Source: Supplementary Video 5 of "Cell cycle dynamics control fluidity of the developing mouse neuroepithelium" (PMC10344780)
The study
The authors combine clonal labelling, live imaging and computer simulations of the epithelial surface to study cell rearrangements in the embryonic mouse spinal cord. Nuclei in this epithelium move between the apical and basal sides during the cell cycle.

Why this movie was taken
To follow the outlines of individual neural progenitors close to the apical surface in live tissue. Brachial neural tube was dissected from E10.5 Sox2-CreERT2/+, mTmG/+ embryos; the mothers had received 1 mg tamoxifen 24 h earlier, so only some cells carry membrane GFP (green). Unlabelled cells are not visible and appear black. No drug treatment is stated. The tissue was held in a fibrin gel and imaged as confocal z stacks with slices 0.7 µm apart; a single plane, the first subapical section, is shown. Single panel; the printed clock runs from 0 to 130 min. Scale bar 5 µm. Tissue orientation is not stated.

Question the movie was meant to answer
How do the outline and area of a labelled cell near the apical surface behave over time, including around any division, and how are any daughter cells positioned relative to each other?

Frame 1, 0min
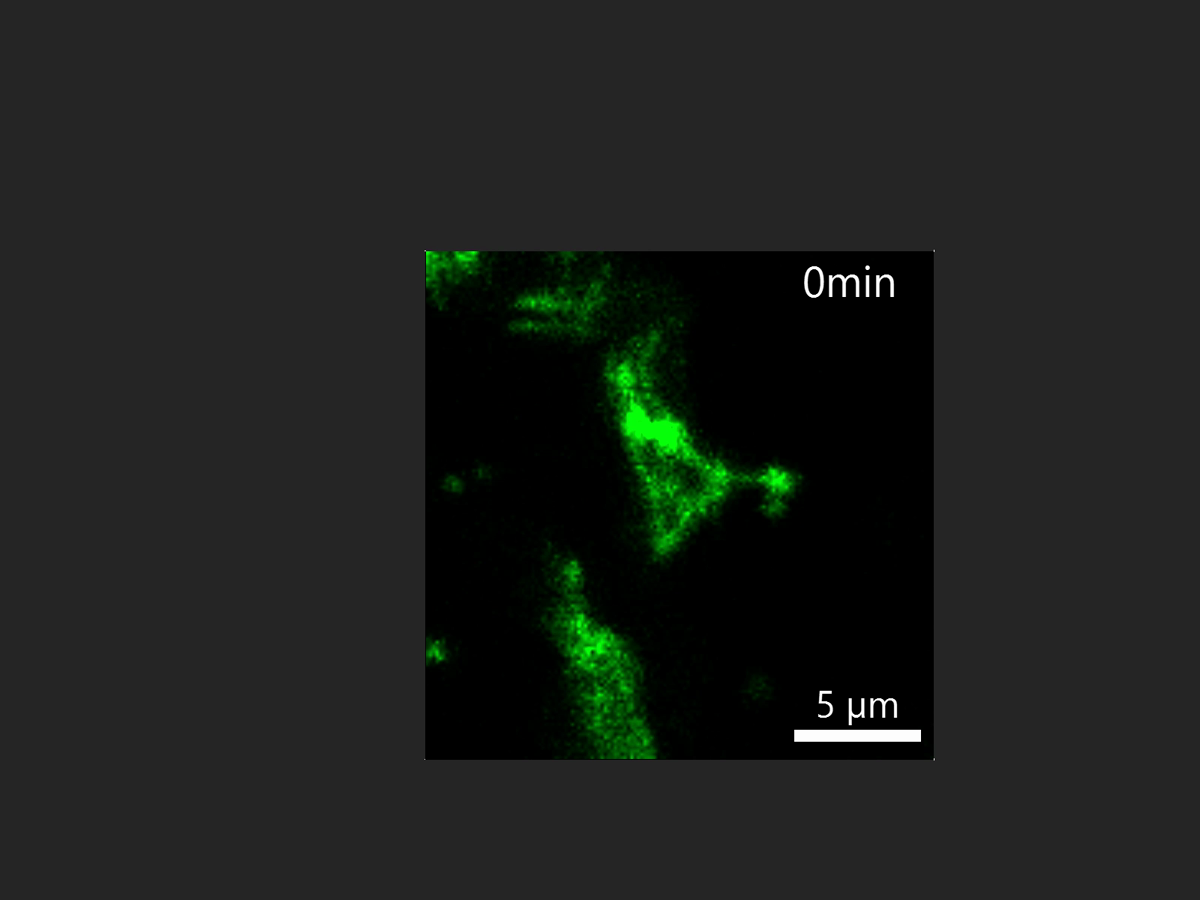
The mouse spinal cord neuroepithelium at E10.5 is a pseudostratified sheet of progenitors, each stretching from the lumen (apical) to the basal lamina and joined to its neighbours by adherens junctions near the apical surface. From other work, nuclei travel basally for S phase and return apically for mitosis, so a cell's apical end is narrow through most of interphase and swells when the nucleus arrives and the cell rounds up. Those swellings, and the divisions that insert new cells, could push neighbours into new contacts. Tamoxifen-activated Cre has switched a minority of Sox2-expressing progenitors to membrane GFP, so single outlines can be followed among unlabelled cells that fill the dark space.

At the start, the central progenitor has a small, angular profile, a triangle roughly 3 by 5 µm with a tapering extension, which suggests a slim interphase process squeezed between neighbours, with the nucleus probably deeper. A thin strand links one corner to a bright membrane spot about 2 µm away, possibly a protrusion. The intense patch on one side may be folded membrane or the abutting membranes of two labelled cells; one plane cannot decide. Another labelled cell nearby is elongated. No cell is rounded for mitosis.

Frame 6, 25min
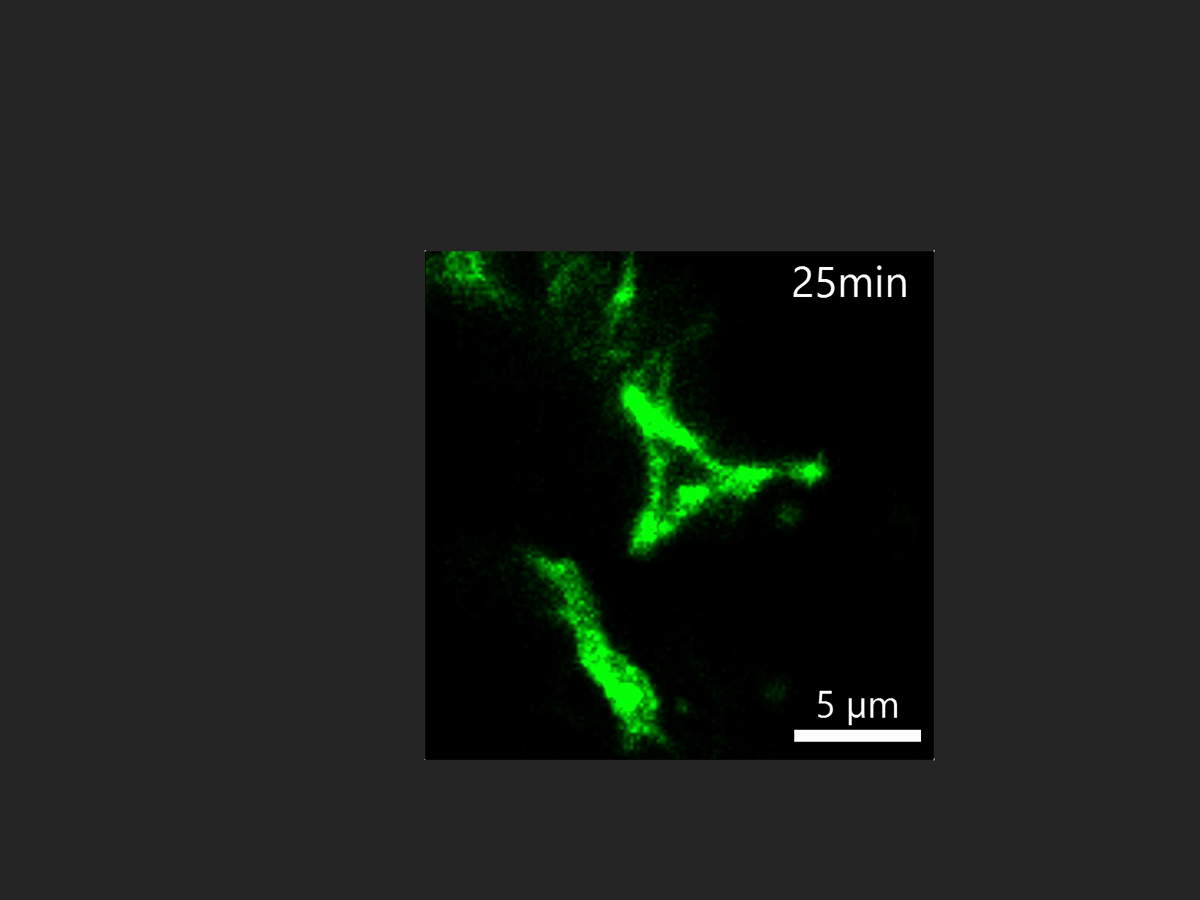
The central progenitor stays slim, with no rounding or sustained swelling, so its nucleus is probably still deeper and mitosis has not begun. Its outline is nonetheless being remodelled: by 25 min the sides curve inward and the corners are drawn out between unlabelled cells. This would fit neighbours bulging against a soft, narrow process, though cortical tension within the cell could contribute. The strand toward the membrane spot is broken at 10 min, faint at 15 min, and continuous and thicker at 25 min. That strengthens the case for a protrusion of this cell, partly leaving the optical plane at times. A bright internal spot, clear from 15 min, may be a membrane compartment or fold.

The neighbouring labelled cell changes faster: by 15 min it shows a finger and a looped process near its end, and by 25 min both are gone and its profile is narrower. Retraction of fine processes is plausible, but a small shift in depth could also remove them from this plane.

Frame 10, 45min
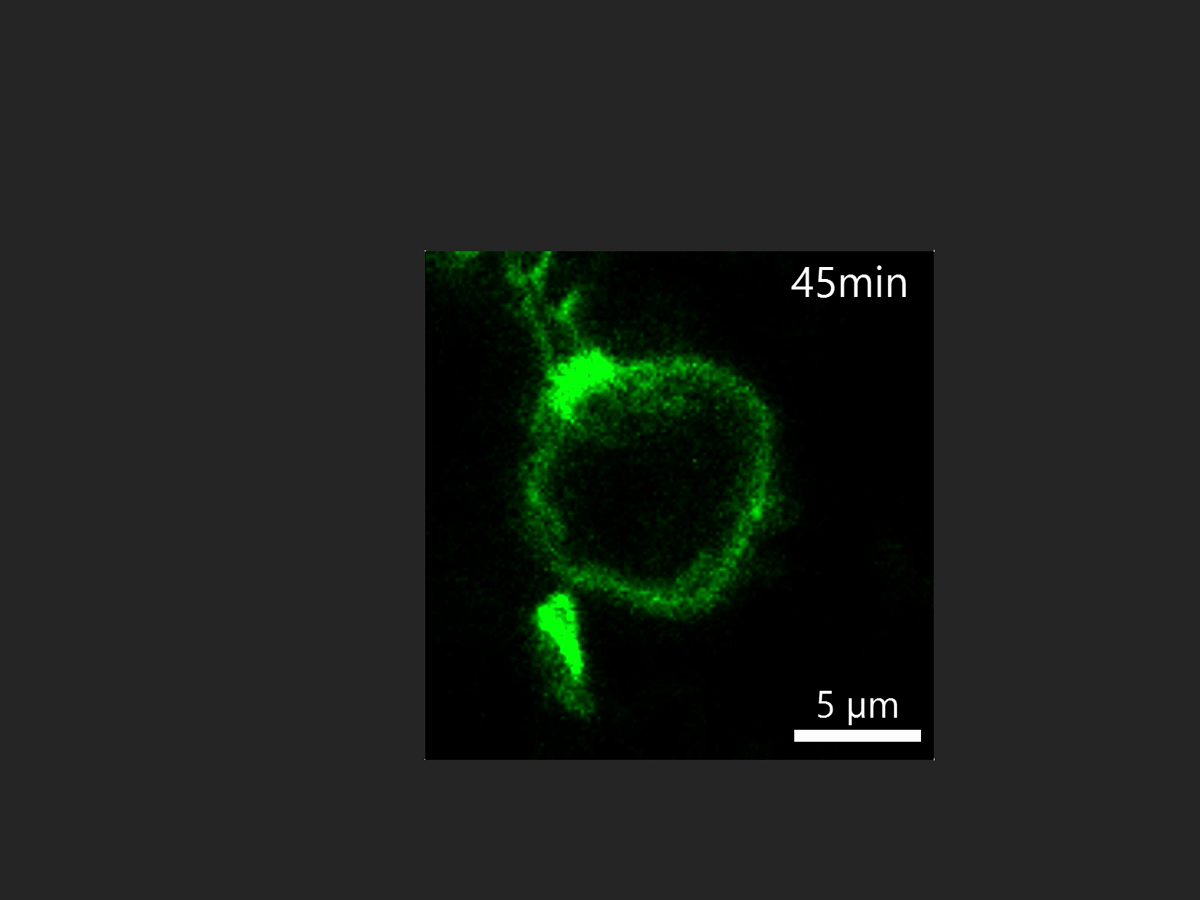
The central progenitor is now almost certainly rounding up for mitosis close to the lumen, and it swells in two steps. By 30 min its inward-curved sides have straightened and its section has already roughly doubled or tripled, from about 8 to 18–24 µm². By 35 min the sides bulge outward, leaving one corner, yet the section is no larger. By 45 min it is a near-round profile about 10 µm across and close to 70 µm². The 40 min view repeats 35 min, so this second, larger expansion could have taken up to 10 min. Arrival of the nucleus from below, followed by mitotic swelling and actomyosin cortical tension, would explain the sequence; the outline is dim and diffuse at 45 min, so a change of optical depth may contribute. Without a DNA marker the phase is unknown, and no furrow is visible.

The rounding cell must displace or indent its unlabelled neighbours. The elongated labelled neighbour is shortened beside it, but much of that shortening is seen by 35 min, before the big expansion, so compression is at most part of the cause. The strand breaks by 35 min and is gone by 45 min, when the swollen edge lies within about 1 µm of where its bright spot was; retraction, absorption into the rounding cell or loss from the plane would all fit.

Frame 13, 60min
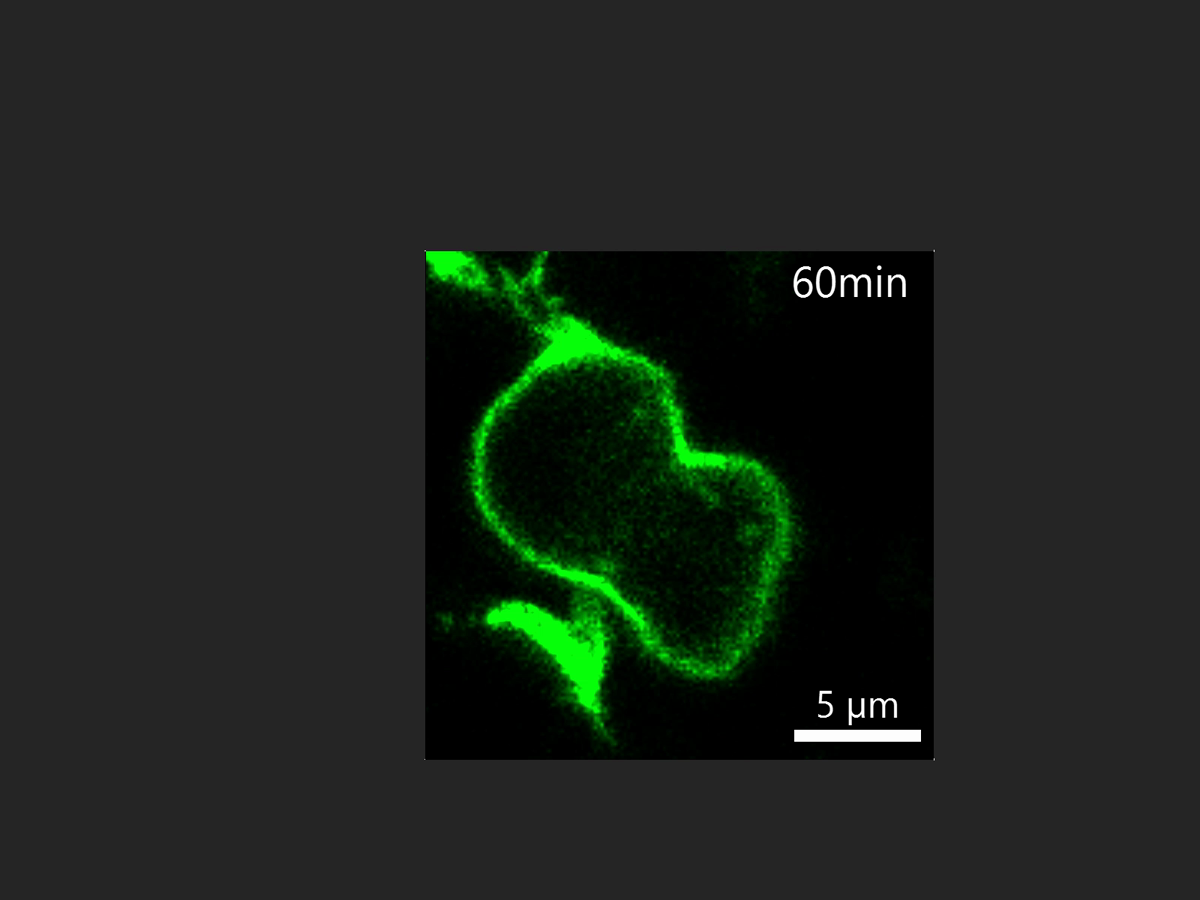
The progenitor has entered cytokinesis, which confirms that the earlier rounding was mitotic. It swells a little more, to about 85–90 µm² by 50 min, and holds that size, 10 to 12 µm across, through 55 min, probably while the spindle assembles and aligns. By 60 min it is a dumb-bell about 15 µm long with a waist of roughly 6 µm, so elongation and most of this ingression took 5 min or less. That speed suggests anaphase spindle elongation with an actomyosin ring constricting the equator. The cytoplasm is still continuous between the lobes. Because both future daughters lie in one subapical plane, the division axis is largely parallel to the apical surface, which would leave both near the lumen as neighbours.

A notch on the side facing the labelled neighbour precedes elongation, at 50 and 55 min. The neighbour is already a broad crescent pressed against that notch at 55 min, while the progenitor is still round, so its spreading did not wait for the furrow to free space. Indentation by the neighbour, or an early one-sided furrow that it follows, could explain this. At 60 min a fainter process from it fills the space beside the waist. The lobe sections differ, about 53 and 40 µm², but one plane cannot establish their volumes.

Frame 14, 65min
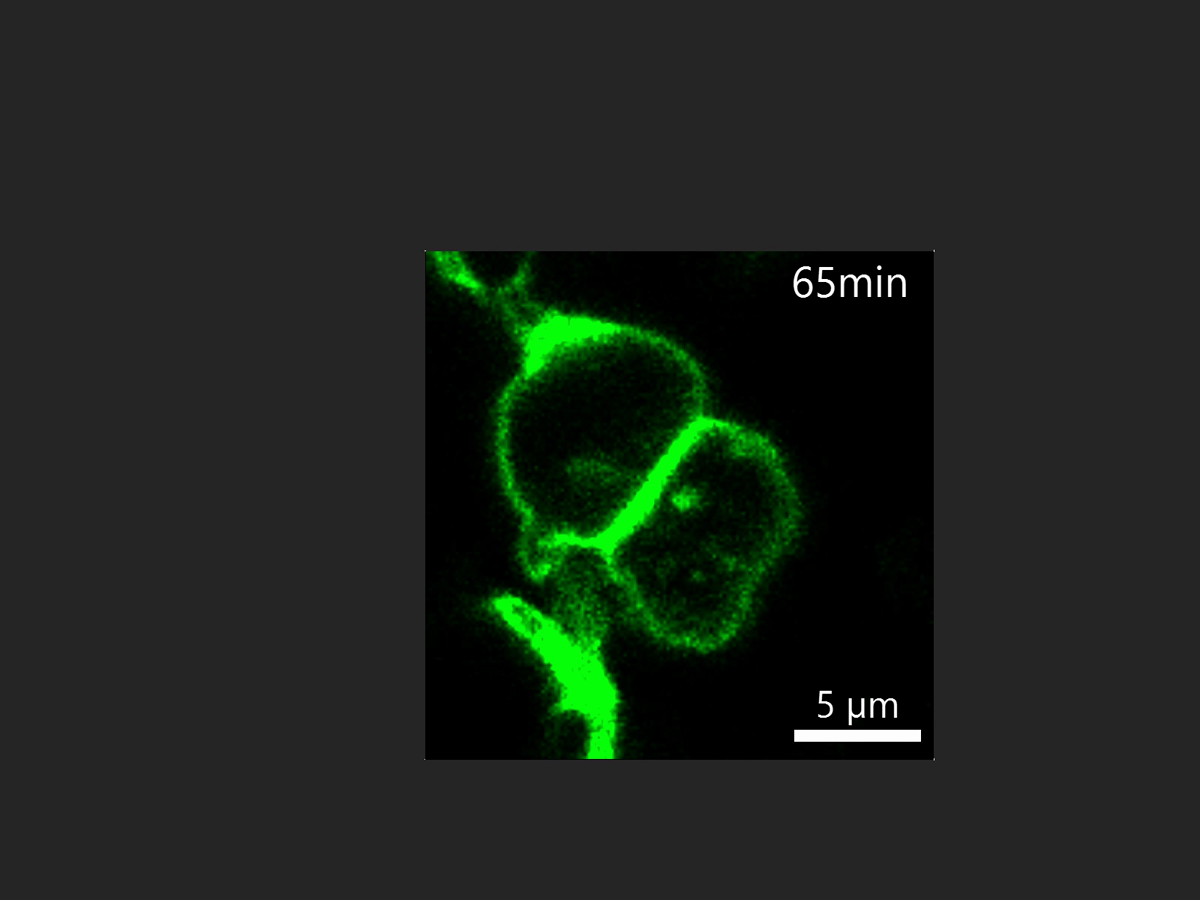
The progenitor has now split into two daughters that remain in direct contact. Where the cytoplasm was continuous at 60 min, a nearly straight partition about 6 µm long separates two profiles, each roughly 6–7 by 9–10 µm. The partition is brighter than the free outlines, as expected if two labelled membranes abut, and no dark gap suggests an unlabelled neighbour wedged between the sisters. Abscission cannot be judged from this plane.

The partition is about as long as the previous waist and lies at the same angle. In other neuroepithelia the furrow ingresses mainly from the basal side toward the lumen, so membrane may have swept up through this plane; rapid ring closure followed by re-expansion of contact within 5 min would look the same. The daughters inherit the inequality of the lobes almost unchanged, at about 51 and 40 µm² in this section, so the partition formed at the waist without redistributing much between them. Whether their volumes differ is unknown.

The labelled neighbour is longer, and its faint process reaches the end of the new interface, probably occupying the furrow's edge. Beside it, one daughter bears a small hooked protrusion, possibly a bleb. The other's bright internal spot may be a membrane compartment.

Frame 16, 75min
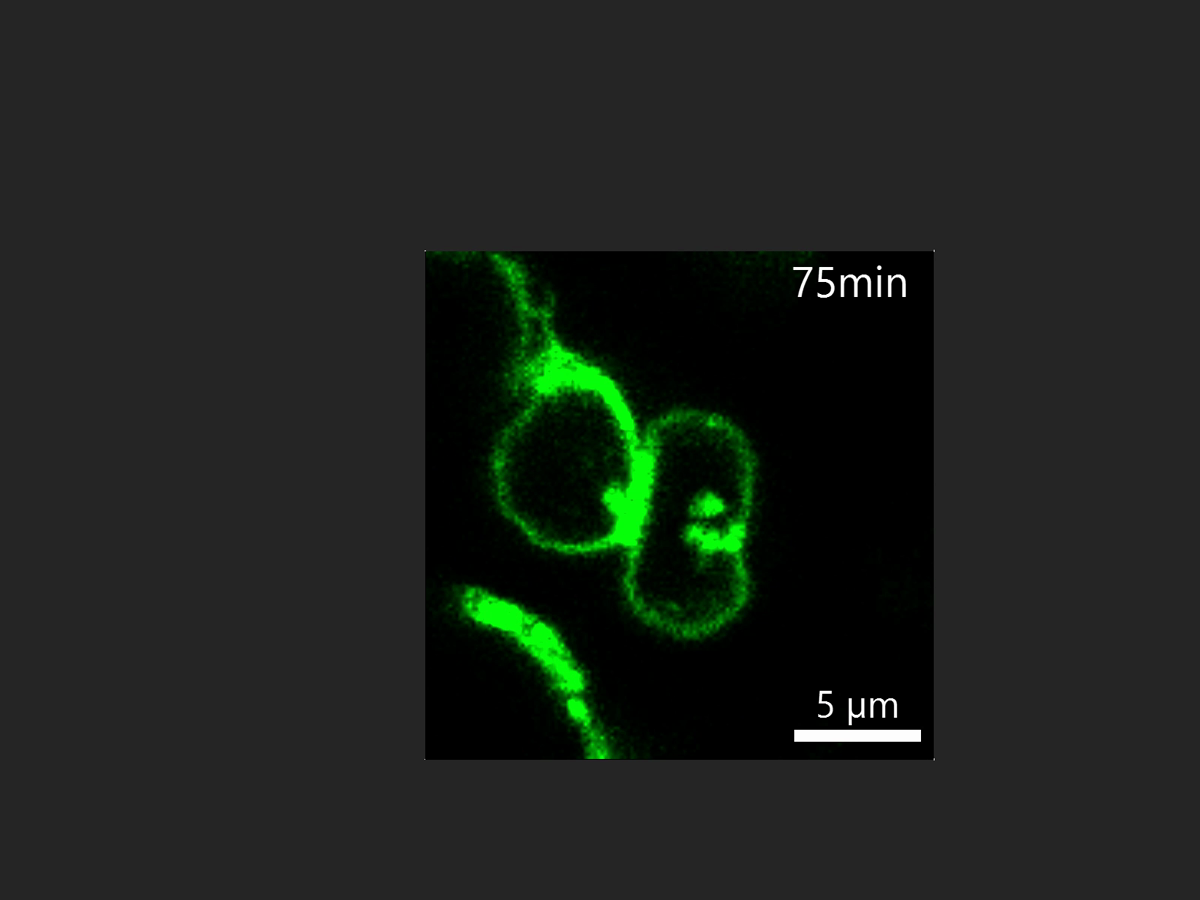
The daughters are leaving mitotic size, mostly in one step, while remaining attached. Their sections hardly change by 70 min, at about 50 and 40 µm²; by 75 min the daughter nearer the bright membrane patch has lost over 40%, to about 29 µm², and its sister about a fifth, to 32 µm², narrowing to about 5 µm but staying nearly 9 µm long. Loss of mitotic swelling and basal departure of the cell bodies would shrink these sections, though a depth shift could contribute. In mouse neocortex, subapical processes pushed aside by the round mother recoil and help drive the daughters basally, fastest in the first 30 min after birth [PMC5931692]; that would suit this timing, but depth is not visible here.

Their interface shortens from roughly 6 to 4 µm and turns by 20–25°, so the pair is being reoriented without separating. Unlabelled neighbours recovering space probably push on it. The longer daughter is indented beside the interface at 70 min and waisted by 75 min, which so soon after division fits squeezing better than another cytokinesis.

Bright membrane gathers inside that daughter's waist and at the interface in its sister: folds, endocytic compartments or, at the interface, midbody-associated membrane are possible. The membrane patch now continues as a thick wall along its daughter toward the interface. The hooked protrusion and the labelled neighbour's process are absent by 70 min, so that contact was transient in this plane.

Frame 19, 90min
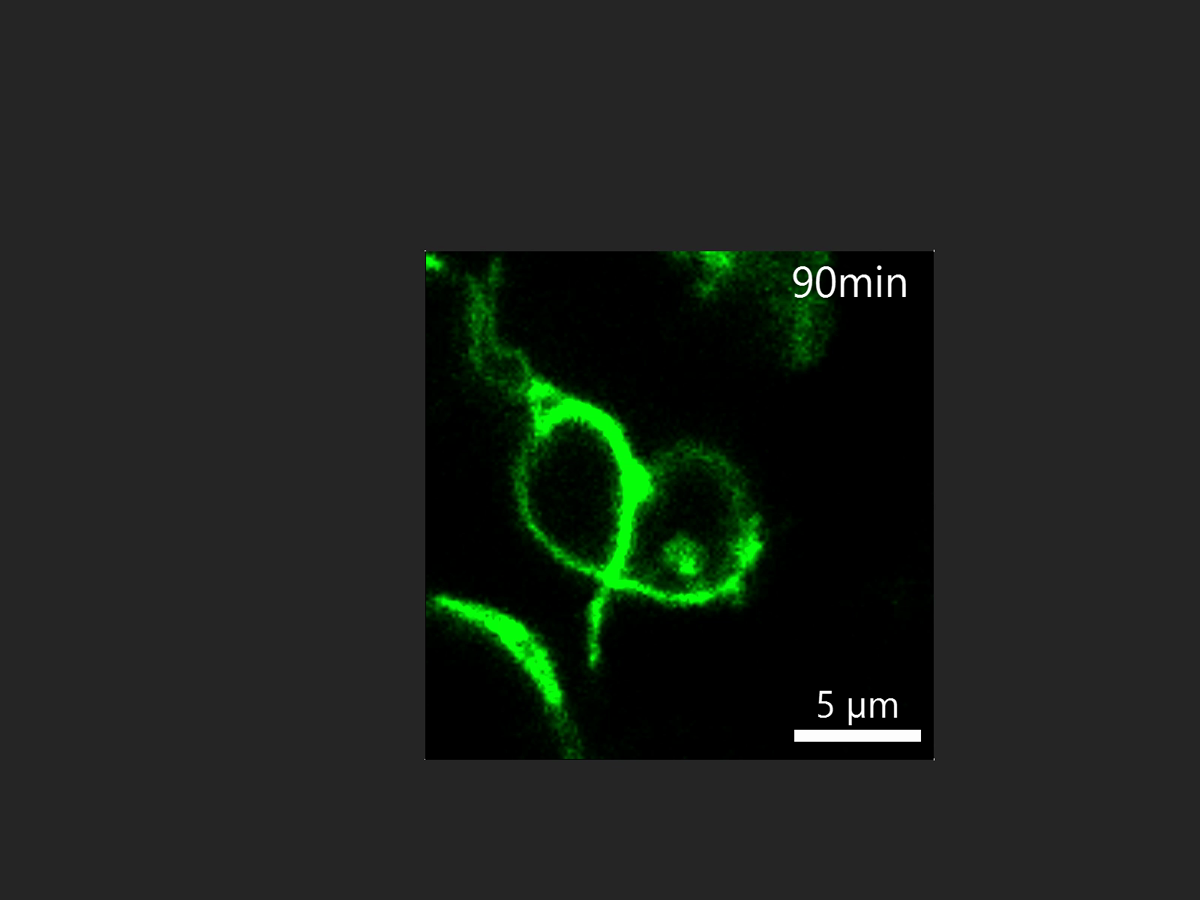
The daughters continue leaving mitotic shape and shrink in this section while staying in contact. The one nearer the bright membrane patch narrows from about 6 to 5 µm and becomes teardrop-shaped, tapering at the junction. Its sister shortens from about 9 to 6 µm and loses its waist by 85 min; since 80 min looks like a repeat of 75 min, this took up to 10 min. The bright membrane at the waist seems to end up near the new edge, so the far lobe was probably retracted or left the plane. That makes a transient bulge a good alternative to the squeezing I favoured.

The sisters' interface stays about 4–5 µm long, with no unlabelled cell visibly between them. From its end a stub at 85 min becomes a thin process about 3.5 µm long by 90 min, probably a protrusion wedged between unlabelled neighbours; its owner is unclear. Other labelled membrane appears nearby, so a depth shift may exaggerate the shrinkage.

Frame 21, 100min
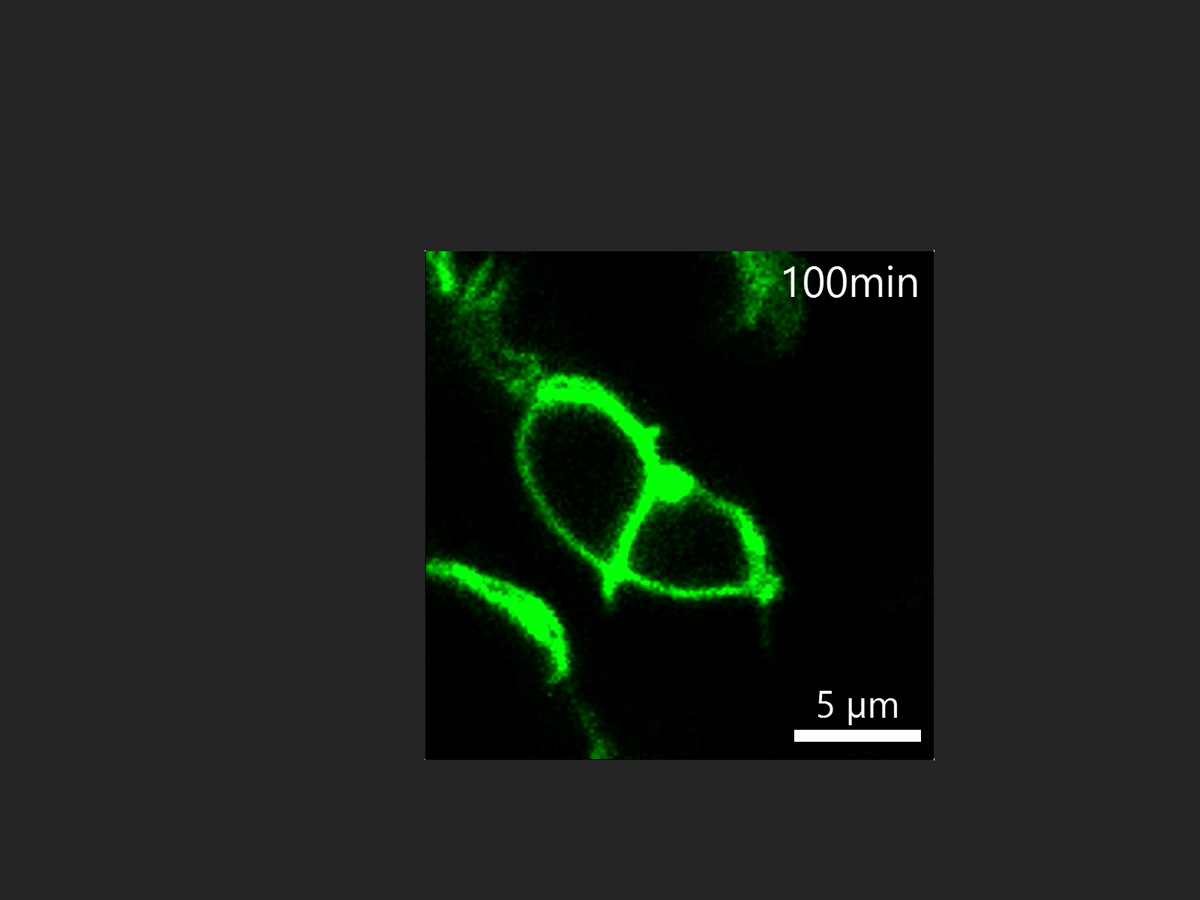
The sisters remain attached but their sections now change in opposite directions, as if each is re-elongating on its own schedule. The daughter nearer the bright membrane patch widens slightly, from about 21 to 25 µm², while its sister flattens, from about 23 to 17 µm², and becomes angular, with a corner that carries a faint process. The 95 min view repeats 90 min, so this took up to 10 min. The sister has probably moved more of its nucleus and cytoplasm basally, leaving a slimmer process moulded by unlabelled neighbours. Opposite changes weaken a uniform depth shift as the explanation, though tissue tilt could still contribute. Its free edge, faint and diffuse at 90 min, is now sharp, so its side wall probably stands more upright in this plane.

The interface stays about 4 µm long and shows no gap, so no neighbour has intercalated here. It swings back by 10–15°, undoing part of the turn it made soon after division, so the pair is being rocked by its surroundings rather than rotated steadily. Bright membrane thickens at one end, possibly folds or midbody-associated membrane. The process at the other end shortens from about 3 to 1 µm, and the flattened daughter's internal spot disappears; either could have left the plane.

